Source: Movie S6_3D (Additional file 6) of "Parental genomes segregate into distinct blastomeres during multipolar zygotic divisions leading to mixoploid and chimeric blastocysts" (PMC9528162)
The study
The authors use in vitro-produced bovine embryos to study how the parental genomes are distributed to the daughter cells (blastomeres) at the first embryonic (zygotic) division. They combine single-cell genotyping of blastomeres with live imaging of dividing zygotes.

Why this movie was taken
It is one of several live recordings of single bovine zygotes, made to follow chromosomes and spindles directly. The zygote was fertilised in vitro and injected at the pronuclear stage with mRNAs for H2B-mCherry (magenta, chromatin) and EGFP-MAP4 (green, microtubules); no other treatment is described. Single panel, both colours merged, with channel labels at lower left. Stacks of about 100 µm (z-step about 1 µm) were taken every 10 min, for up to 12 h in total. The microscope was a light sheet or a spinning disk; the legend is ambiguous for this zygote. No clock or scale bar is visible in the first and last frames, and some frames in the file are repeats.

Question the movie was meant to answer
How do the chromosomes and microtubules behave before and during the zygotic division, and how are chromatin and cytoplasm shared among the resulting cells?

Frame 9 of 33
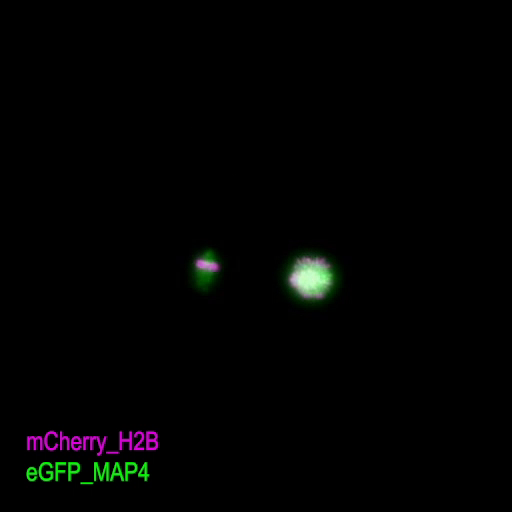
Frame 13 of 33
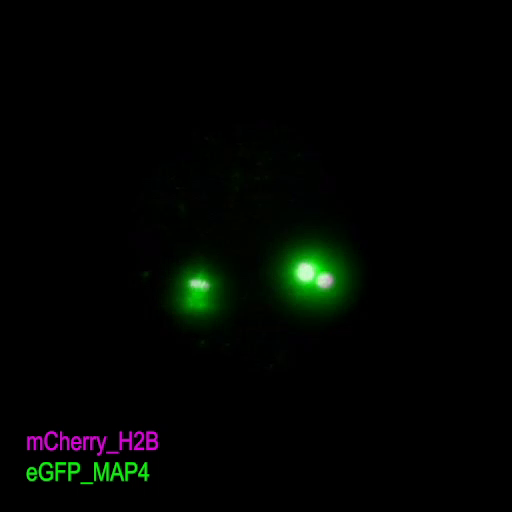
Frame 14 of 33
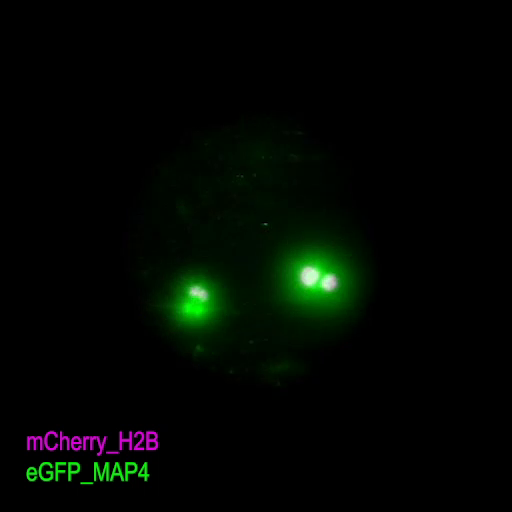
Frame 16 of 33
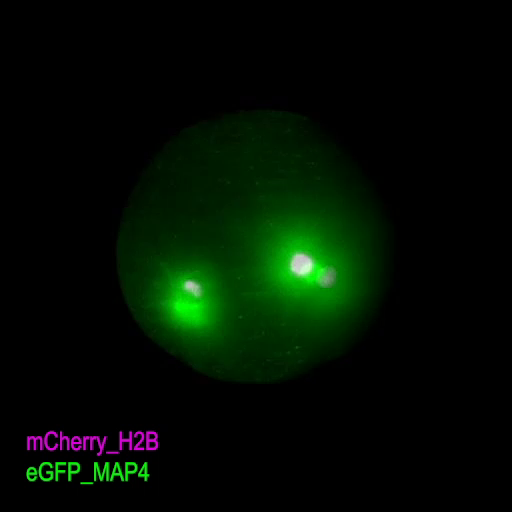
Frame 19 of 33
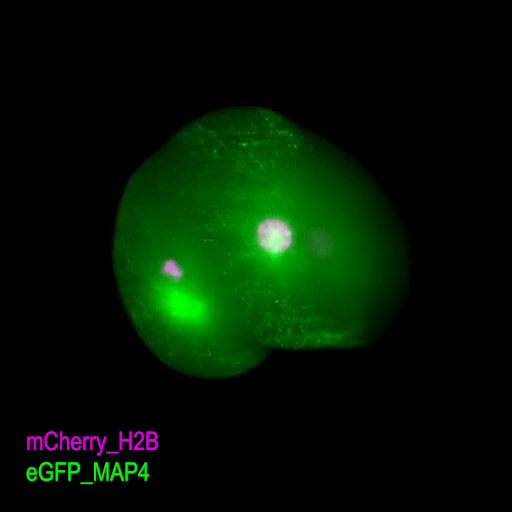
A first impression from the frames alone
A bipolar spindle with an aligned plate apparently sends its whole chromosome set to one side. Seen: the small H2B plate lies between two MAP4 halves at frames 9-10. It then becomes a bilobed clump, with the dense MAP4 band on one side only, and moves away from that band. It forms one nucleus, and no chromatin appears beyond the band through frame 33. The set moves toward the half-spindle that formed later and stayed weaker, not toward the half where MAP4 first gathered. Inference: kinetochores may have attached to one pole only, the sisters may not have separated, or the chromosomes may be unreplicated single chromatids. This would give one blastomere an undivided set by a route other than a missing spindle. A sister set hidden in depth is the main alternative.

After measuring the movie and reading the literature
Late extra-pronucleus spindle never visibly divides its chromosomes
In one cow zygote with three pronuclei, the extra pronucleus built its own two-ended spindle late, lined up its chromosomes and then left mitosis without visibly splitting them, so the whole set apparently ended up as one nucleus in one cell, which the authors themselves report.

One bovine zygote with three pronuclei built a large spindle around two of them and a small one around the third. The question was whether the small spindle, though bipolar with an aligned plate, kept its whole chromosome set together. The decisive tests, a search of the raw z-planes and sequencing of the cell, could not be run.

In the projection the answer is yes, for 1 of 1 such spindle. Microtubule signal gathered first below the small chromatin mass, then formed two halves around an edge-on plate at frames 9-10. The main plate had split by frame 11; the small one stayed a single body in 16 of 16 later distinct frames and swelled into one nucleus. MAP4 thickened on its lower side while chromatin and band drew apart. At the mirror position beyond the band, residual H2B was 1.3-9% of the set's peak, and an added copy at 15% brightness stood out in all 16 frames. The test cannot see a set clipped to black or hidden behind the plate, and image-wide residual rose to 12-16% in two late frames. 'Moves toward the weaker half' needs softening: the plate was off-centre from the start and part of the shift is fading of the upper half.

Two other movies contain a separate mono-parental spindle. In S7_3E it aligned early and split cleanly. In S5_3C one bright set sits beside a band with a patch about 15% as bright beyond it, and the authors score segregation. One-sided appearance alone is therefore weak evidence; the edge-on plate and lower residual make a hidden sister unlikely here, not impossible. S3_3A and S4_3B show ordinary division.

The best account is that the cell left mitosis on the main spindle's schedule, soon after the small plate aligned. With one late and one early spindle this is a correlation. Why the plate did not split is untested. Slow decondensation and a small, dim re-forming nucleus lean toward missing replication, but dim H2B also fits a hidden half, and the signal fell then recovered as display scaling changed.

The source paper already reports the core: this spindle never reached anaphase or telophase, its genome was extruded into one cell, and delayed assembly is given as the reason; Fig. 3D shows it. Distant bovine spindles can segregate, and lagging paternal genomes in Drosophila fail to separate. What remains is a minor undiscussed detail, the off-centre plate and one-sided band.

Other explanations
1. Sister set hidden in depth, directly behind, or clipped to black (about 15%). For: S5_3C looks one-sided with a far set only about 15% as bright and the authors draw a second set there; light H2B of the small nucleus; the adding test uses displayed pixels and cannot test clipping. Against: edge-on plate, unlike the rounder set in S5_3C at frame 41; residual 1.3-9% at the mirror site; no third nucleus by frame 33; the authors had the stacks and report no anaphase.
2. All kinetochores on one pole as the sole cause (about 12% overall, part of the 80%). For: off-centre plate, one early MAP4 focus. Against: no steady poleward movement before exit; kinetochores not labelled. PMC8563290 finds that a single centrosome gives no significant asymmetry.
3. Monopolar spindle or lost pole (under 3%). Against: both halves present at frames 9-13.
4. Duplicates, scaling or drift (under 3%). Against: 16 distinct frames after frame 10, with the main set dividing in the same frames.

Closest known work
PMC9528162 (source, opened): same zygote, same conclusion. Left as new: only the description of the off-centre plate and one-sided band, and a mechanism that is untested.
PMC8563290 (opened in passages): distant bovine mono-parental spindles, mostly with one centrosome, segregate in anaphase, with no significant asymmetry. Same system; no failed anaphase in the passages read.
PMC4491702 (opened in passages): in Drosophila a lagging paternal genome fails to separate at the first mitosis; it cites Wolbachia work in which unresolved paternal sisters do not separate (cited papers not opened). Same principle; differs in organism, cause, and a shared spindle with bridges.
PMC10965688 (opened in passages): weak spindle checkpoint in early mouse embryos, compatible with exit not waiting for a late spindle; different species, no extra spindle.
PMC11199590 (not opened, abstract opening only): human first mitotic spindles and multinucleation.

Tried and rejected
H2B as DNA content: not usable, small-set sums go 36k (frame 9), 39k (10), 25k (11), 22k (13), 25k (14, 16), 36k (17) as scaling and views change; the merged colours top out near 210, so clipping cannot be ruled out. Axis profiles after frame 23 run into the main nucleus and were discarded. The image-wide residual reaches 12-16% at frames 31 and 33 and was not traced to a structure. At frames 11-14 the mirror site is only about 28 px from the plate, so a set lying within the dilated mask of the plate would be missed. Searches for two-spindle somatic cells, unreplicated-genome mitosis, and tripronuclear or polyspermic mitosis gave no direct match.

